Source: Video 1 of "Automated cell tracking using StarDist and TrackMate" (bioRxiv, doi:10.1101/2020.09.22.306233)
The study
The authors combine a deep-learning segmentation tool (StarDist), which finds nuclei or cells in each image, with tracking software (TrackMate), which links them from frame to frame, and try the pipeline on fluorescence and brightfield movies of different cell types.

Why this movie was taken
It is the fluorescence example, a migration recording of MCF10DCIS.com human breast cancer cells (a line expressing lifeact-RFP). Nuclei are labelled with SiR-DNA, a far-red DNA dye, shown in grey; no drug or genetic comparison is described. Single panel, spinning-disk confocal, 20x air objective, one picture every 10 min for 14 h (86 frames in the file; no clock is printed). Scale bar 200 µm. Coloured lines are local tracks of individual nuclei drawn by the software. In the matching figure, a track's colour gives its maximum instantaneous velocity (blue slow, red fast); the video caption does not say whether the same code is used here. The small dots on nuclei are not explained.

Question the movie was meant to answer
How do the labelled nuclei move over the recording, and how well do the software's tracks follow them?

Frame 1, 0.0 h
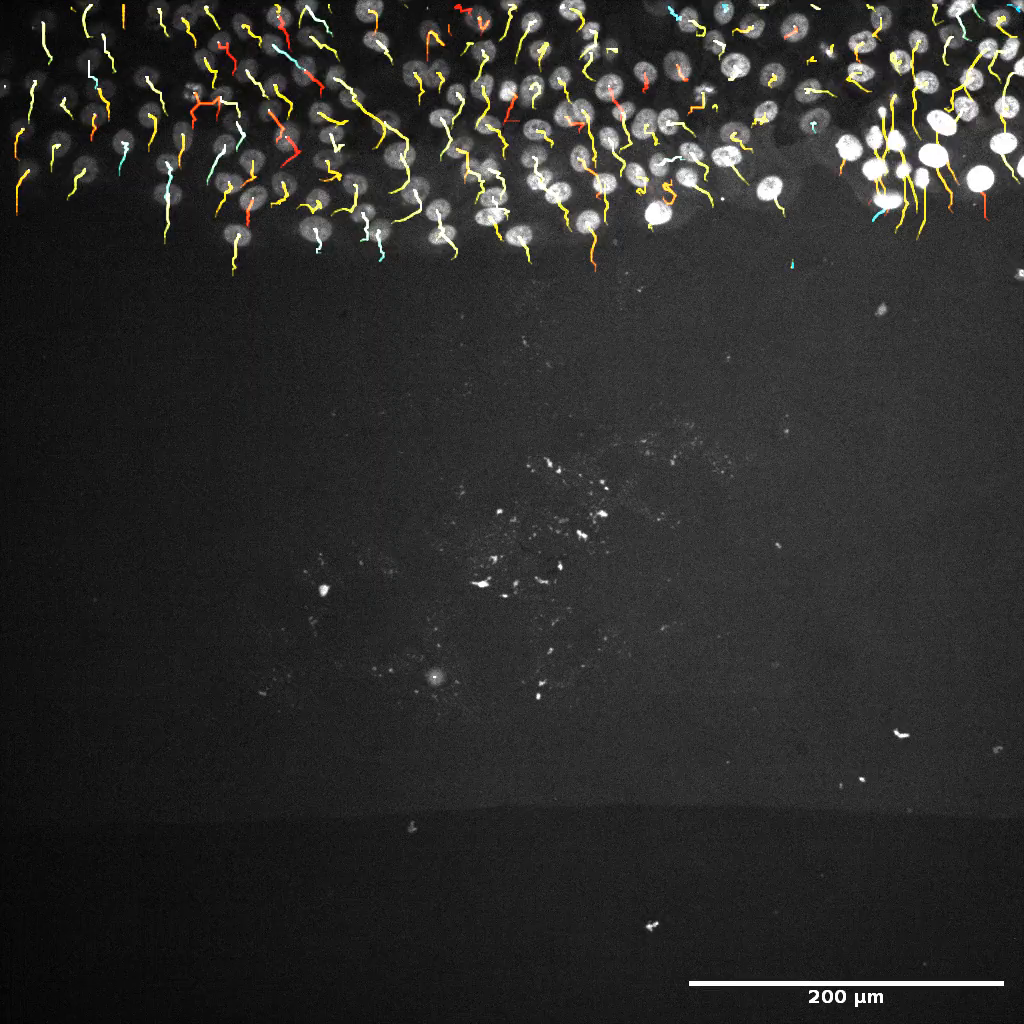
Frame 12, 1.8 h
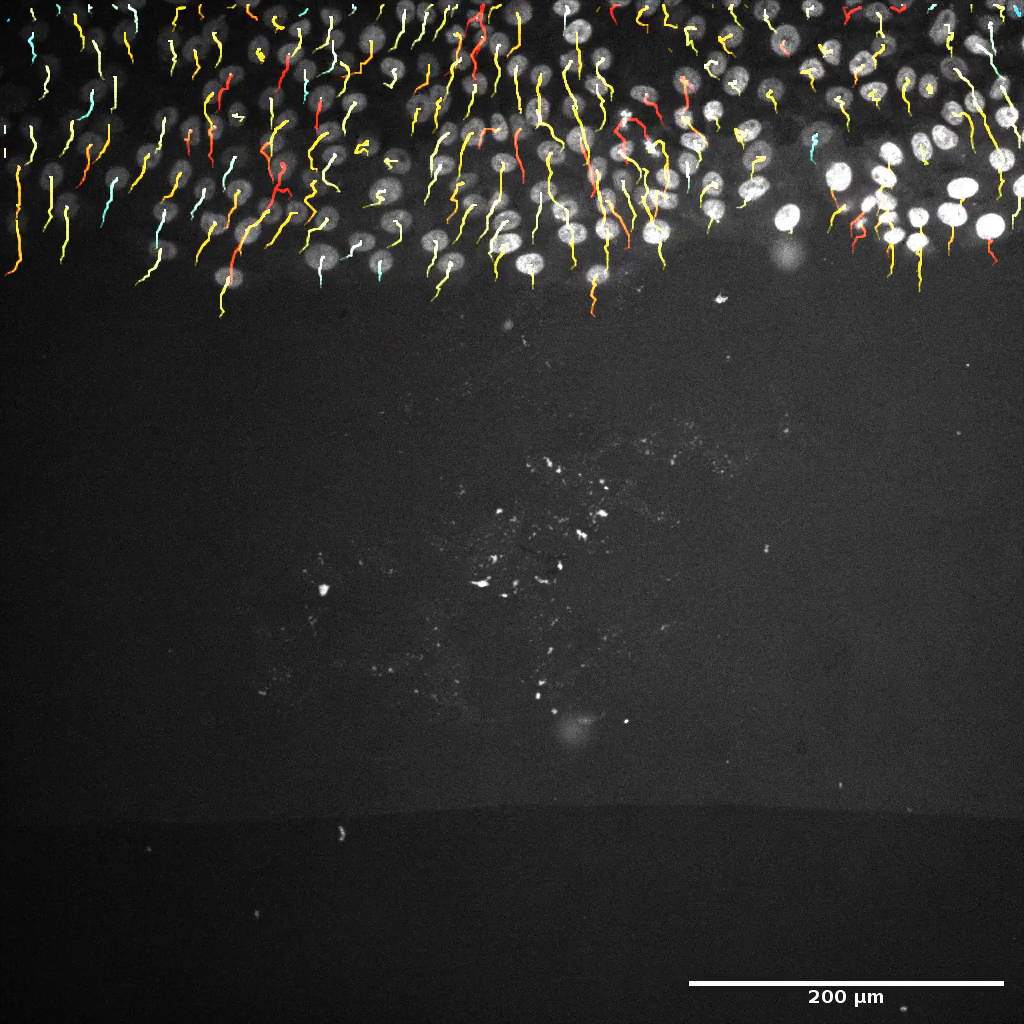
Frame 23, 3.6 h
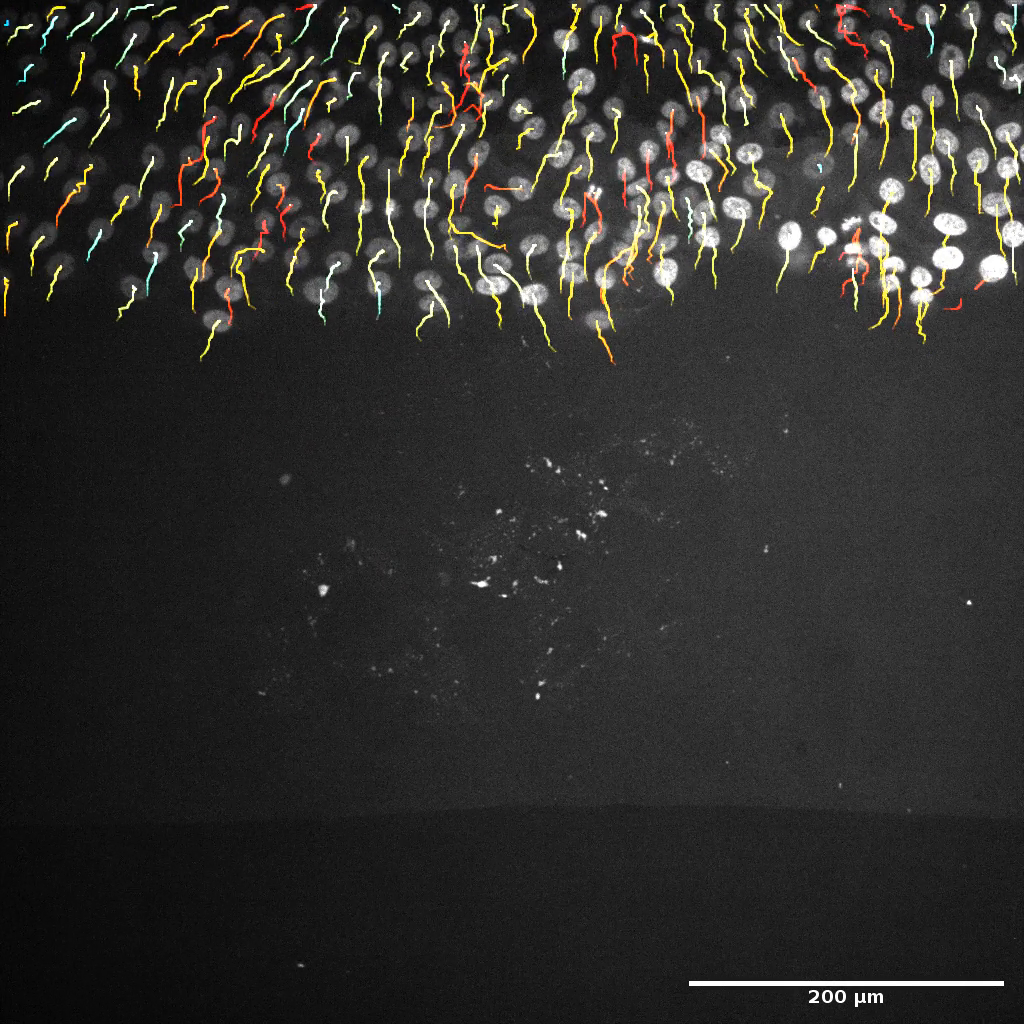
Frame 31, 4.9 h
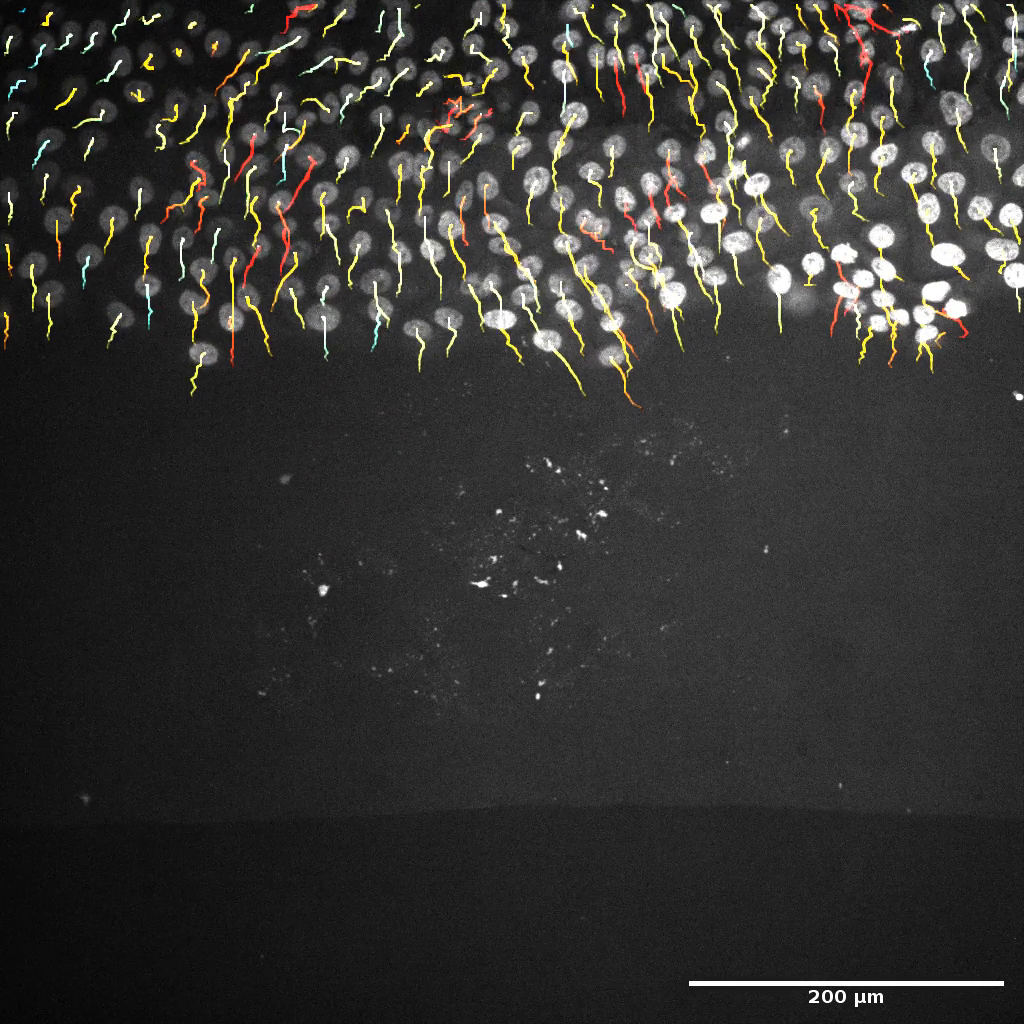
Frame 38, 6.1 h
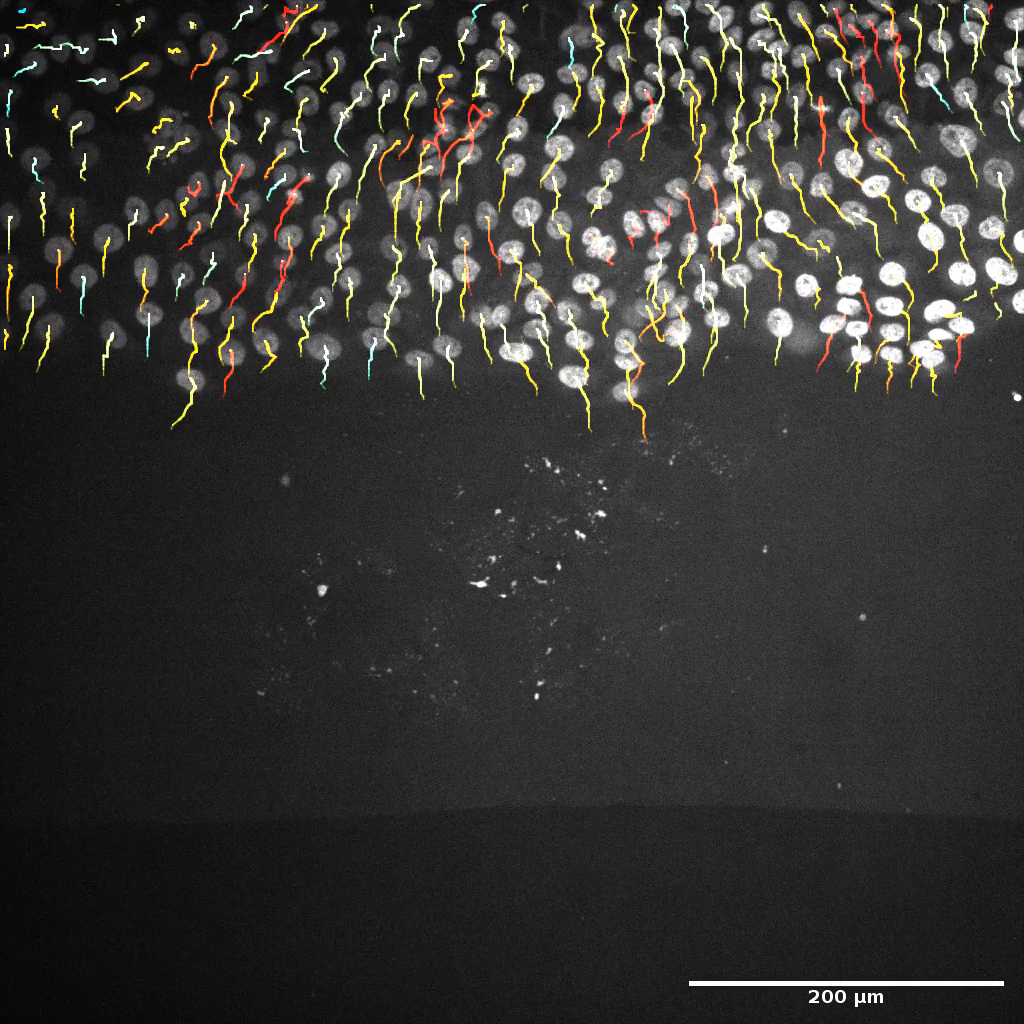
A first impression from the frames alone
Leaders appear to hold the foremost positions from the first frame, rather than emerging at about 7 h. Frames: followed backward through the sheets, the nucleus that leads alone at 11.9-14.0 h appears to be the one already foremost in its stretch of front at 0.0 h. Its drawn track keeps the same appearance and it stays in nearly the same lateral position throughout. The far-side leader can likewise be followed back to a foremost nucleus at 0.0 h. The notes describe leaders lengthening their lead from about 7 h. The positions suggest instead that both were in place from the start and only amplified a small early lead. Known: in other epithelia, leaders can be selected by forces from followers before they visibly protrude, and may later be replaced. Inference: leadership here may be a long-lived cell state or a product of initial edge geometry. With only two leaders, chance is possible.

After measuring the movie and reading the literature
Leader nuclei traceable to the starting front row
In one film of a breast cancer cell sheet closing a gap, both leading nuclei can be followed back to the front row in the first frame, but the eventual lone leader was then ahead only of its closest neighbours and passed one slightly further along the edge after about 1.5 hours, which needs no special leader cell to explain.

A few nuclei run ahead at the edge of this spreading sheet. The first reader proposed that the two leaders held the foremost places from the first frame and only amplified a small lead.

What could not be tested comes first. Whether these cells are in a special state, or pulled by their followers, needs many fronts and a view of protrusions or forces. There is one field with two leaders, and the other two movies contain no sheet.

The identities hold for 2 of 2 leaders. Forward and backward tracking join the final lone leader to the same front-row nucleus at 0 h, as the images do by eye. The left leader is continuous until it divides at about 10.8 h.

Being foremost depends on the width of front compared. Against nuclei within ±38 µm the main leader is first in 86 of 86 frames. From ±51 µm outward it begins 10 µm behind one nucleus, and for ±51 to ±95 µm is first only from frame 10, 1.5 h. The left leader starts first at all but the full width, sometimes by only 0.6 µm. Neither kept one lateral position.

The takeover came without acceleration. The main leader's early speed was ordinary for it, while its two flanking nuclei were slow; two nuclei further along were faster than it. How large the early gain was depends on the front measure: about 22 µm in most settings, 8 µm in 3 of 12.

Amplification is not supported. Starting lead did not predict gain. Whether it predicted later lead depends on which nuclei count as the front: strongly with all, not significantly with edge nuclei only. Persistence is also not special to leaders: of 9 traceable nuclei first within ±38 µm at 0 h, 6 were still first at frame 57 and 4 at frame 61. Redrawn chance changes give a gain as large as the main leader's in over half of runs, though this null is weak against a real leader state.

After the left leader divided, one daughter stayed first through about frame 79 and then fell level, so division did not cancel leadership at once.

The preprint draws these tracks in Figs 1 and 2B but I found no discussion of leaders. Early leader selection is known in MDCK sheets, with forces measured. What remains is a modest count in one field: leaders come from the starting front row, and the main one was settled by about 1.5 h rather than 7 h.

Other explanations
1. Long-lived leader state (about 15%; untested, no marker). For: the main leader moves at 17-21 µm/h throughout and is foremost within ±38 µm in 86 of 86 frames. Against: other nuclei reach such speeds in some periods, non-leaders also keep local first place, and chance reproduces the gains.
2. Followers select the leader early (about 10%; untested, no forces or lamellipodia measured). For: first place settled by 1.5 h, as timing in PMC6110746 would allow. Against: nothing here separates it from chance.
3. Amplification of a small early lead (about 5%). For: the main leader's lead rises from 3.8 (or 17.1) to above 30 µm. Against: across front nuclei initial lead does not predict gain (rho near 0; -0.08, -0.19, -0.75 at frames 29, 57, 80).
4. Emergence at about 7 h (under 5%). For: the main lead and its gap to followers do widen late. Against: first place held since frame 10 at ±51 to ±95 µm.
5. Identity error (under 2%): rejected by two-way tracking and by eye.

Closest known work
Nearest: PMC6110746 (opened, passages read). MDCK leaders appear about 30-45 min after release and raised forces behind them precede protrusion. Same: leaders settled early. Different: forces and lamellipodia measured there; nuclear position only here. 
PMC5664975 (review, opened): asks whether front cells have special skills; permanent leaders in fish trunk neural crest, exchangeable ones in border cells. 
PMC11023636 (opened): SiR-labelled nuclei tracked in keratinocyte sheets; speed and persistence, no rank test in the passages read. 
PMC4831833 (not opened, abstract opening only): confinement geometry affects edge speed. 
Left as new: only the frame-by-frame ranking of front nuclei in one MCF10DCIS.com field; title and abstract searches found none.

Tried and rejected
My first draft said flatly that the main leader was not foremost at frame 1; a check shows this depends on the stretch (true only for ±51 µm or wider). It also said division cancelled the left lead; that followed one daughter only, and the other kept first place through about frame 79.
Population test: rho 0.56-0.88 between lead at frame 1 and later lead (n 13-20; without the two leaders 0.65-0.87). This supports persistence but included nuclei in gaps far behind the front. Against a smoothed front: 0.47 (p 0.11), 0.28 (p 0.38), -0.20 (p 0.56) at frames 29, 57, 80, and 0.31-0.45, non-significant, in a repeat. Lead at frame 11 predicts frame 57 (0.61, p 0.036) but not without the two leaders (0.32, p 0.37); lead at frame 43 predicts frame 57 even without them (0.81, p 0.005), so lead persists over a few hours. With a ±140 µm window the early rise dips at frames 7-11. The frame-86 drop in lead (57 to 33 µm) was attributed to choice of front nuclei, not tested.

